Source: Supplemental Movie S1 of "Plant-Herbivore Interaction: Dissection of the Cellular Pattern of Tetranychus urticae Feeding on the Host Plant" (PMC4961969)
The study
The authors use video, histology and microscopy to examine how the two-spotted spider mite, a plant-feeding mite with a retractable stylet, interacts with leaves of bean and Arabidopsis while feeding.

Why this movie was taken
It belongs to the recordings used to recognise and time individual feeding events. Adult female mites (London reference strain, reared on bean) were starved for 12 h, then ten were placed on a leaf disk 1.5 cm across and filmed under a dissecting microscope with a colour camera. The leaf is probably bean, as stated for the related Supplemental Movie S3; the caption of this movie does not name the plant. Single colour view, no stain or fluorescent marker; the stylet is not directly visible during feeding. The printed clock, read as minutes:seconds, runs from 00:10 to 00:41, apparently at real speed. No scale bar is seen in the first and last frames.

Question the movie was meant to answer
How does each mite behave on the leaf surface over this period, and does the position, posture or movement of any mite change, and when?

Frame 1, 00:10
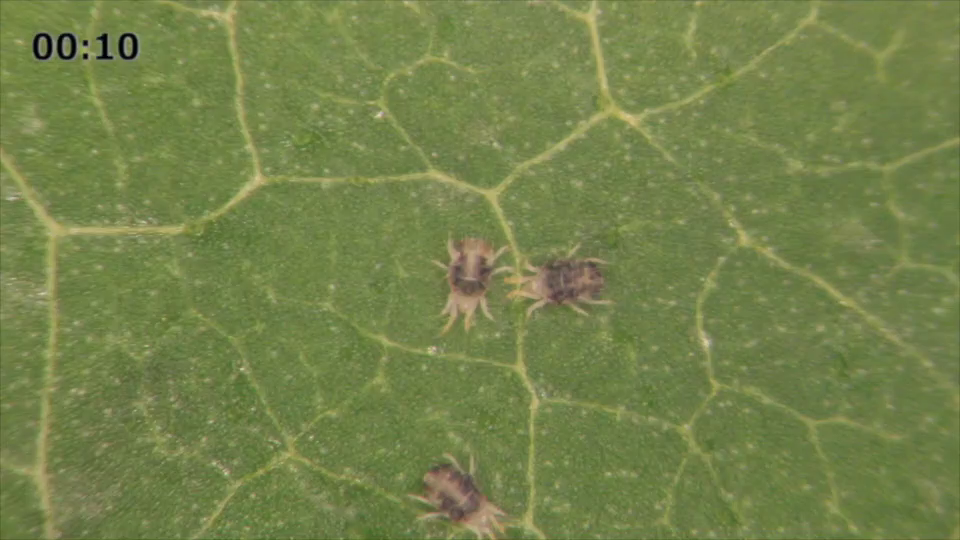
Three adult female spider mites share a leaf surface divided by branching veins into islands of photosynthetic tissue, and that tissue is their food. Known work shows that *Tetranychus* protrudes a thin stylet from the mouthparts between its front legs, passes it between epidermal cells or through a stomatal pore, and empties individual mesophyll cells below. The stylet works out of sight, so feeding has to be inferred from posture: a feeding mite should hold its body still with its mouthparts against the leaf, while a searching mite walks and probes with its forelegs. Twelve hours of starvation should give these females a strong drive to feed, and the recording tests when each one settles or moves.

At the start, two mites stand close together beside a minor vein. One has its pale front end and forelegs turned away from the vein junction above it; the other faces its neighbour's flank, its forelegs reaching across the vein. The third stands apart near the edge of view. Dark patches show through their translucent bodies, probably gut contents retained despite the fast. All have their legs spread in a stable stance, but a single frame cannot separate feeding from a pause, or show whether the close pair are interacting.

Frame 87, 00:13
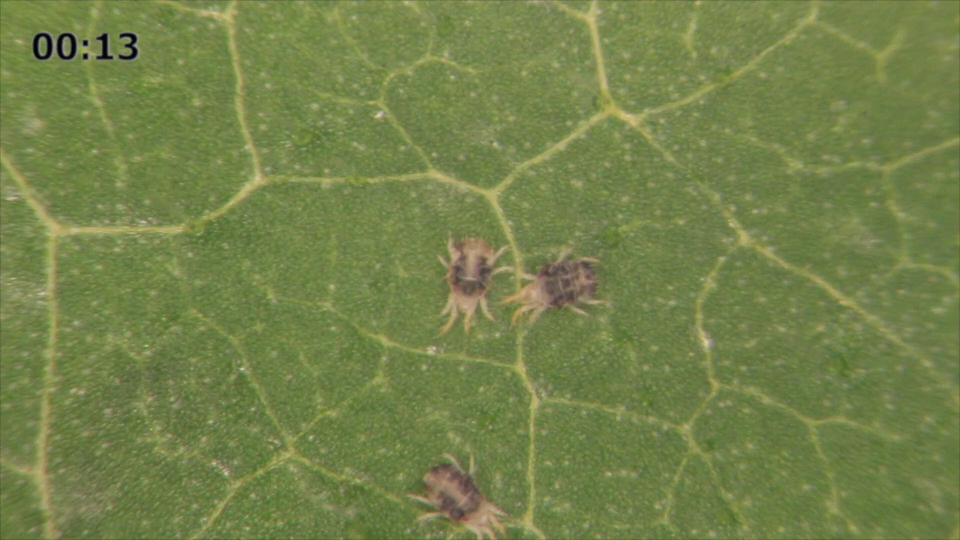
The mite facing its neighbour's flank is the active one: it explores the other mite with a foreleg, then begins to turn away, so it is probably still choosing a path or probing site. It first keeps its heading and shifts only slightly. Around 00:12 it stretches one foreleg across the vein until the tip lies at or almost at the neighbour's flank, just beside the neighbour's outstretched hind leg, and holds it there for about half a second. It then draws that foreleg back and, near 00:13, begins to swing its front end away from the flank and along the vein, away from the upper junction, by less than ten degrees so far. In spider mites, the front legs carry touch and chemical sensors, so finding the other mite in its way may have prompted the turn, though contact itself is not resolved. Its mouthparts shift sideways with the turn, which argues against a stylet anchored in the leaf at that moment.

The neighbour kept the same foothold and body axis and did not visibly respond, even to a foreleg at its flank; the distant third mite also stayed in place. Their stillness is consistent with feeding, but three seconds cannot exclude rest.

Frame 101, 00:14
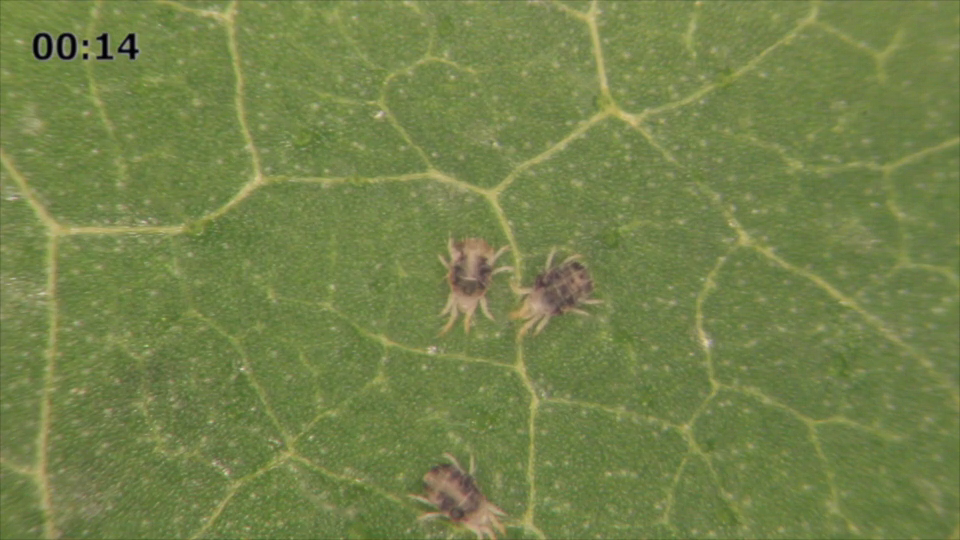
The reorienting mite is still turning and has not started to walk away, so it is probably still choosing a heading or probing site rather than feeding. Over about half a second its body swings steadily, by roughly 15 degrees, bringing its long axis from nearly across the vein to oblique. Its front end moves away from the neighbour's flank and down along the vein, while its body centre advances much less. It turns by re-placing its legs: the forelegs shift their footing near the vein, whereas the hind legs move little. The mouthpart region is carried sideways by about a fifth of the body length, which strengthens the case against an inserted stylet, although the stylet itself is hidden.

The turn carries its forelegs clear of the neighbour's outstretched leg. That fits avoidance after contact, but sampling the leaf or vein surface could produce the same turn. The neighbour neither withdraws its leg nor shifts its stance, and the distant mite also holds still. Both remain compatible with feeding or rest.

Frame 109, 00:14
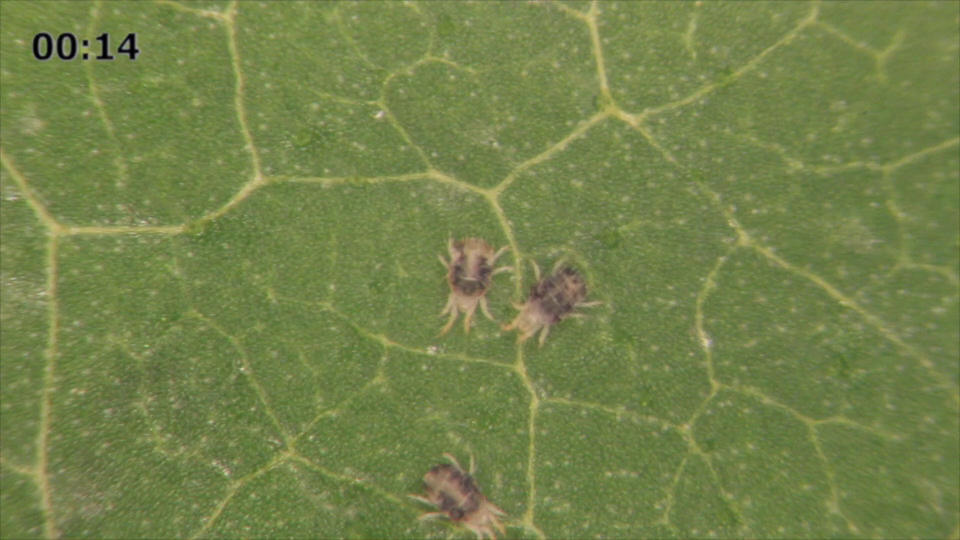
The turning mite is now starting to walk: within a fraction of a second it combines further rotation with a small forward advance, so it is probably still searching and not feeding. The forelegs reach across the vein first. The leg that had been bent toward the neighbour is then drawn in and re-placed farther forward, and a hind leg on the same side steps toward the vein. With the hind legs now joining in, the stepping looks more like the onset of walking than the earlier pivot. The mouthpart region travels forward with the body, so an anchored stylet is unlikely.

The new course weakens the earlier idea of simple avoidance, because the mite's leading foreleg comes close to the neighbour's forelegs instead of moving away from them. It may be heading past the neighbour's front end or sampling the vein edge. Contact is not resolved, and neither the neighbour nor the distant mite visibly responds.

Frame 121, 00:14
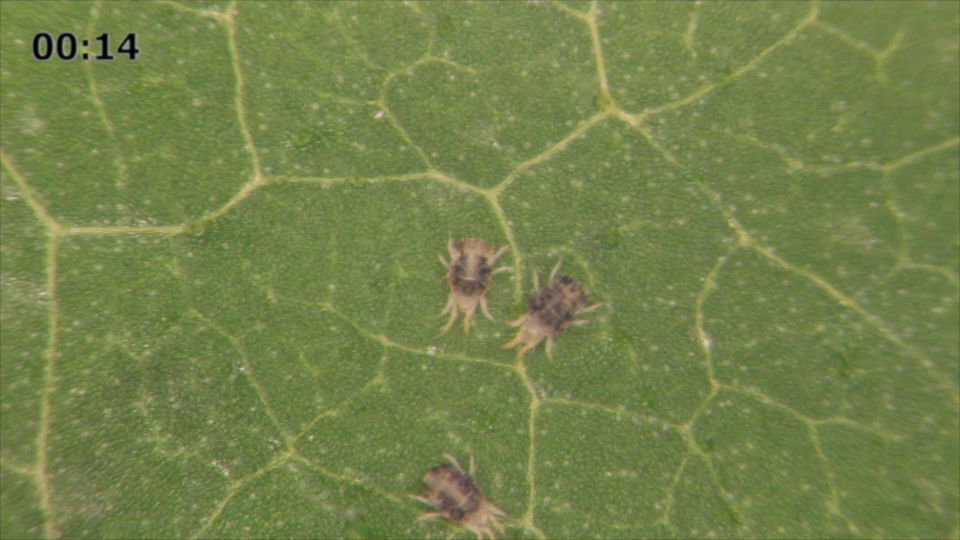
The searching mite is now walking, slowly, with its body carried forward by a small fraction of its length as its heading swings closer to the line of the vein. The forelegs step first, reaching down the vein and then alternating as they find new footholds near the lower vein junction. The body follows, while the hind legs trail and stretch out behind it, as expected if planted feet are pushing the body ahead. In many arachnids, flexor muscles bend the legs and fluid pressure helps extend them; that probably contributes here but cannot be seen.

The foreleg that had come near the neighbour's forelegs is now re-placed farther along the vein, so passing in front of the neighbour looks less likely than following or crossing the vein. The mouthparts keep moving with the body, which still argues against feeding. The neighbour and the distant mite hold their footing, so this stepping draws no visible response.

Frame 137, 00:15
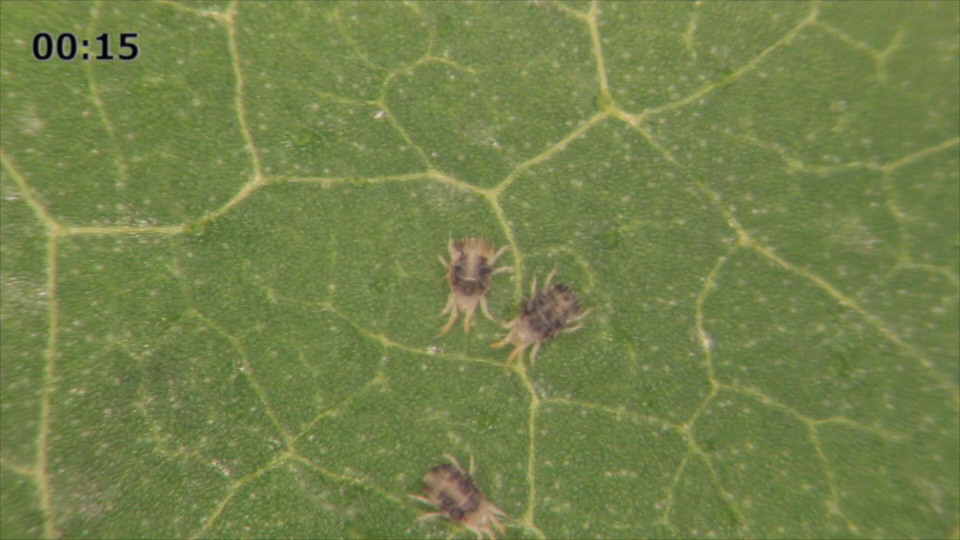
The searching mite has moved from its first reaching steps into coordinated walking. A foreleg reaches over the vein and takes a new foothold on the neighbour's side, then stays there while the body comes forward by about an eighth of its length. The hind feet hold their places at first, probably pushing. Then the one farther from the neighbour is lifted and set down closer to the body, followed by the one nearer the vein. Staggering the steps this way probably keeps enough feet on the leaf for grip and stability.

The mouthpart region is carried along with the body toward the vein, so the mite is probably still not feeding. Its heading has stopped swinging toward the line of the vein and has turned back by about five degrees, so it is moving obliquely across it. This corrects the last note: a path in front of the neighbour is again plausible. The neighbour and the distant mite do not visibly shift, so the approach alone has not displaced the neighbour.

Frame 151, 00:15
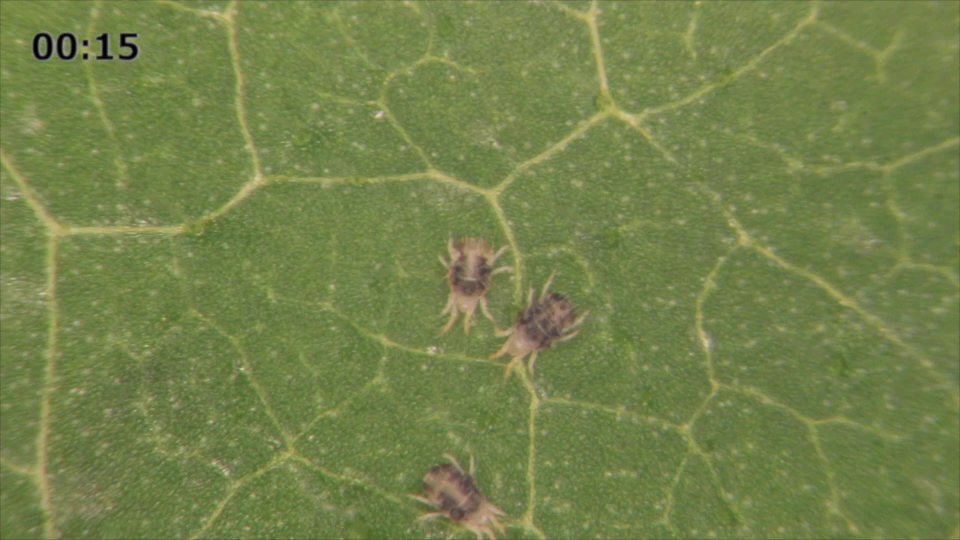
The searching mite keeps walking, advancing about a tenth of its body length and bringing its mouthparts close to the lower vein junction. It is therefore probably still sampling the surface, with no pause long enough to suggest a stylet has been inserted. The body moves forward over planted feet: the leg nearest the neighbour stays almost in place, and a hind leg stretches out behind as the body leaves it. The foreleg farther from the neighbour then reaches beyond the side vein, extending the next step before the body follows.

The body now shifts more along the vein than across it, although its heading does not change, so passing below the neighbour's forelegs looks more likely than pushing between them. Vein relief may guide the feet, but this short stretch cannot show that. The neighbour keeps its stance although one foot comes tip to tip with its second leg, and contact is not resolved; the distant mite also stays put. Their continued stillness fits feeding, but equally rest.

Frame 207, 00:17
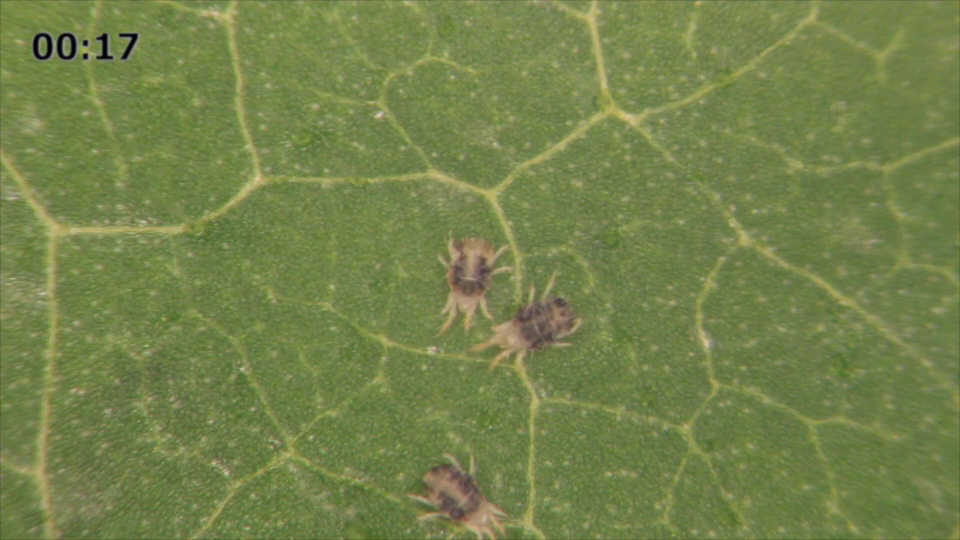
The searching mite's walk breaks off near the lower vein junction. It first makes a small step and shift of heading, then holds almost the same stance for most of a second before turning again. This is probably a stop to sample the surface with the forelegs and mouthparts. A shallow stylet probe cannot be excluded, but the next movement carries the mouthparts sideways, so sustained feeding has not begun.

In the last part of the interval, the rear swings round and the forelegs reach farther over the vein, into the tissue in front of the neighbour. The hind leg stretched toward the upper vein stays nearly in place, so the mite is mainly pivoting rather than walking on. The pivot points it more directly across the vein, though still below the neighbour's forelegs.

The neighbour makes its first, small response, if it is one: near 00:16, with the other mite's foot at the tip of its second leg, it draws back the foreleg nearer the vein slightly while its body stays in place. Touch could explain this, but so could an unrelated leg adjustment, and it does not retreat. The distant mite keeps its stance.

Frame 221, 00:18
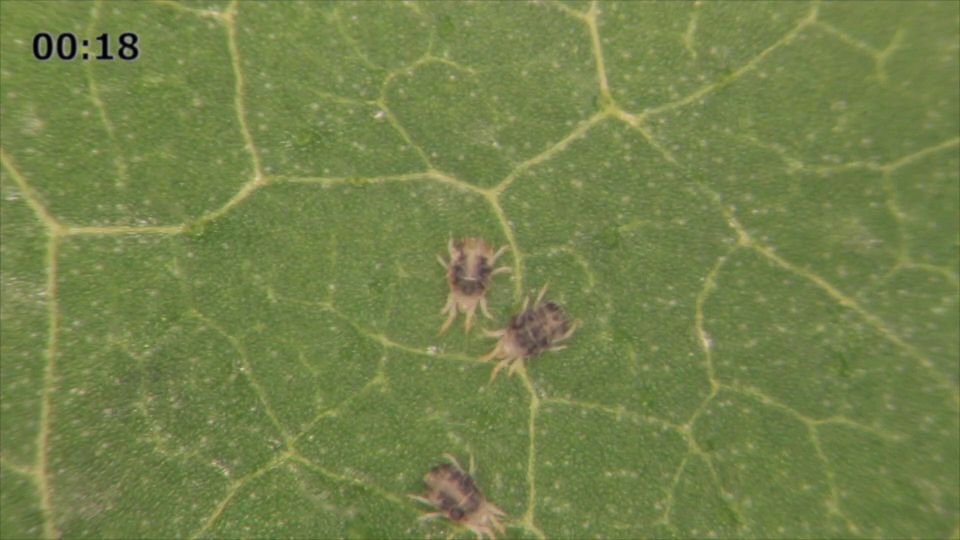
The searching mite adjusts its course again as it starts to move: it turns a few degrees back toward the lower vein junction while its body edges forward. It draws back the foreleg that reached farthest into the neighbour's tissue island, then re-places its forelegs closer to the junction. A leg behind them now extends toward the neighbour's forelegs, probably as a supporting foothold, though it could also sense the other mite by touch.

The mouthpart region moves with the front of the body, by about an eighth of the body length and slightly more than the rear, so an anchored stylet is unlikely and any probe during the preceding pause was brief. Repeated foreleg placement fits surface sampling better than settled feeding. The neighbour and the distant mite keep their stances, so the turn follows no visible displacement or threat from the neighbour, although unseen contact or chemical cues remain possible.

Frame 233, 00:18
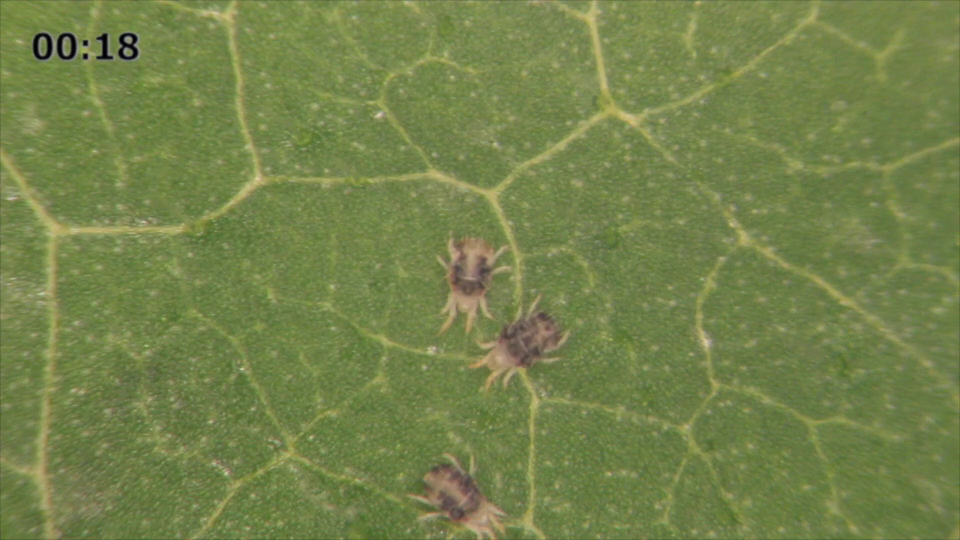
The searching mite is walking again, moving obliquely across the vein below its neighbour's forelegs, so it is still exploring rather than feeding. One foreleg reaches forward first and plants on the far side of the vein. The body then advances by about a seventh of its length over that foothold, with almost no change of heading, while the hind legs are brought forward in turn. The leg that had extended toward the neighbour is re-placed farther ahead and slightly away from the neighbour's forelegs, which fits its role as a supporting foothold better than sustained touching.

The pale mouthpart region travels with the body over the side vein, so no stylet is anchored. The turn toward the junction now looks like a course adjustment within the crossing.

The neighbour and the distant mite keep their footing, so even this close passage has displaced neither.

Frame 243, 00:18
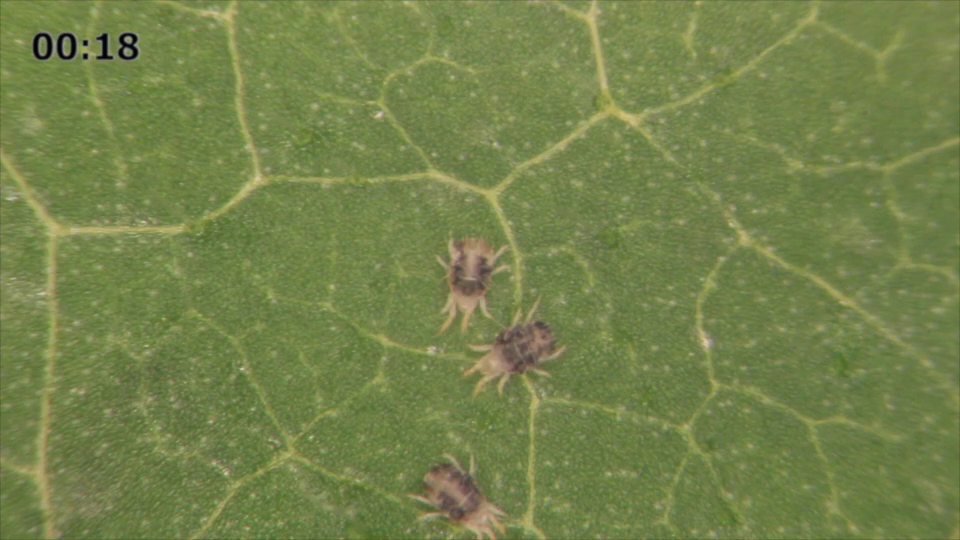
The searching mite keeps walking on the oblique course it resumed in the last note, with no new pause that would suggest feeding. The foreleg on the neighbour's side steps first and then stays planted. The leg behind it is next re-placed farther ahead, and the opposite foreleg reaches forward last. Over these footholds the body advances by roughly a tenth of its length, while the hind leg near the vein keeps its place and is probably pushing. Staggered stepping like this probably keeps several feet gripping the leaf at once.

The pale mouthpart region travels forward with the body, toward the tissue below the side vein. Any sampling here is therefore probably by legs or mouthparts in passing, without an anchored stylet.

The leg re-placed alongside the neighbour's forelegs takes its new foothold beyond them, which again fits support better than touching. The neighbour and the distant mite do not visibly shift their bodies; feeding and rest both remain possible for them.

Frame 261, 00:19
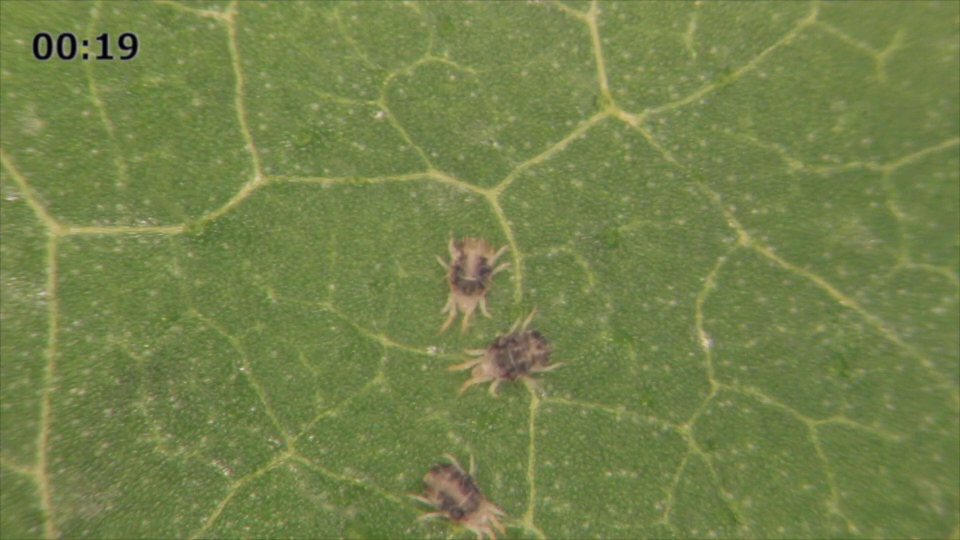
The searching mite has slowed from walking to a small steering turn, so it is still choosing a course or probing site rather than settling. It first slips forward by roughly a tenth of its body length, after which its body centre stays almost in place. Its rear then swings away from the upper vein, with the trailing hind leg re-placed to follow, while the second leg on the neighbour's side keeps nearly the same foothold and probably acts as a pivot. Late in the interval the forelegs reach well ahead of the mouthparts, the one on the neighbour's side alongside the side vein, probably to test the surface there.

The body now points more nearly along the side vein, so the course toward the tissue below it, suggested in the last note, is bending. The mouthpart region shifts only slightly late in the turn, so a brief shallow probe cannot be excluded, but the continued turning gives no sign of settled feeding. The neighbour flexes the foreleg nearer the vein slightly out and back without moving its body, and the distant mite does not change stance.

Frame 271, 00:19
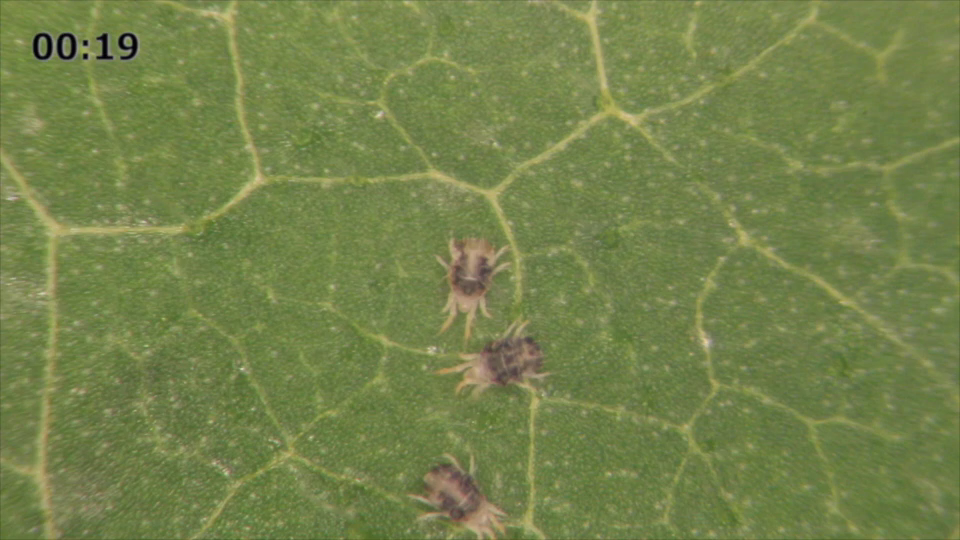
The searching mite steps forward again after its steering turn, still exploring. It keeps nearly the same heading and glides forward by roughly a tenth of its body length in a third of a second, a normal walking pace for this mite. The trailing hind leg near the upper vein comes forward as the body moves. The foreleg on the neighbour's side then reaches farther along the side vein, and the opposite hind leg is re-placed last, having stayed planted and probably pushed the body ahead. The pale mouthpart region moves with the body, so any probe during the turn was brief.

The neighbour now makes its clearest movement so far: as this step begins, its foreleg nearer the vein straightens toward the passing mite and stays extended, while its body does not shift. It probably senses the other mite by touch, odour or leaf vibration, although an unrelated adjustment is possible. A foreleg can move without withdrawing an inserted stylet, so the neighbour could still be feeding. The distant mite holds its stance.

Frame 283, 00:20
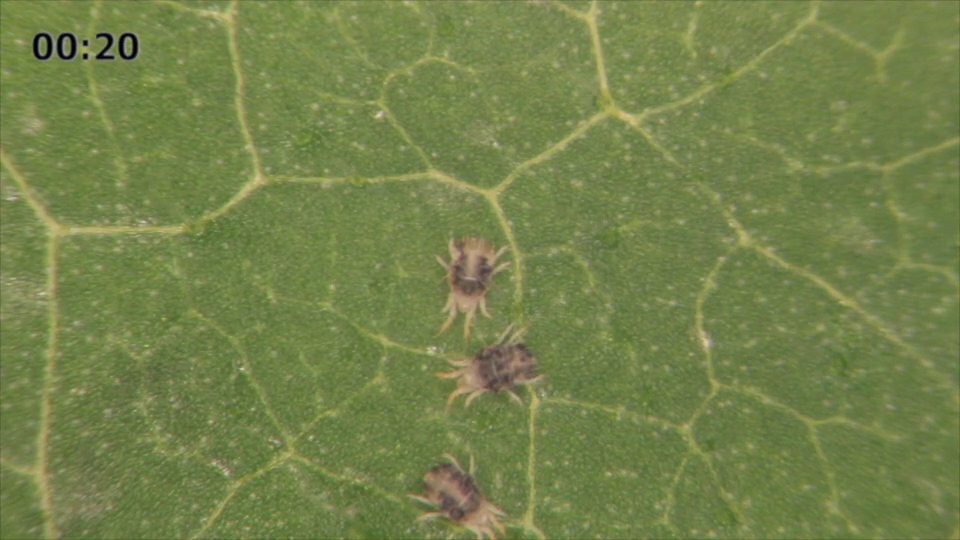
The searching mite keeps walking and exploring, at about the same pace as in the last step, and slows only toward the end. The foreleg farther from the neighbour swings away from the side vein into the tissue below it and stays planted there. Meanwhile the body glides forward by roughly an eighth of its length, with little change of heading. The foreleg along the side vein keeps its foothold, while the rear legs toward the upper vein stretch out behind as the body leaves them, probably pushing. A leg on the opposite side is repositioned late in the interval.

The mouthparts move forward with the body, so sustained feeding has not begun. The slowing at the end could precede probing, but it fits the pause before another steering turn equally well.

The neighbour keeps its foreleg extended without withdrawing or visibly following the passing mite. That fits a brief sensory response or simple re-placement better than the start of a retreat. The distant mite stays settled.

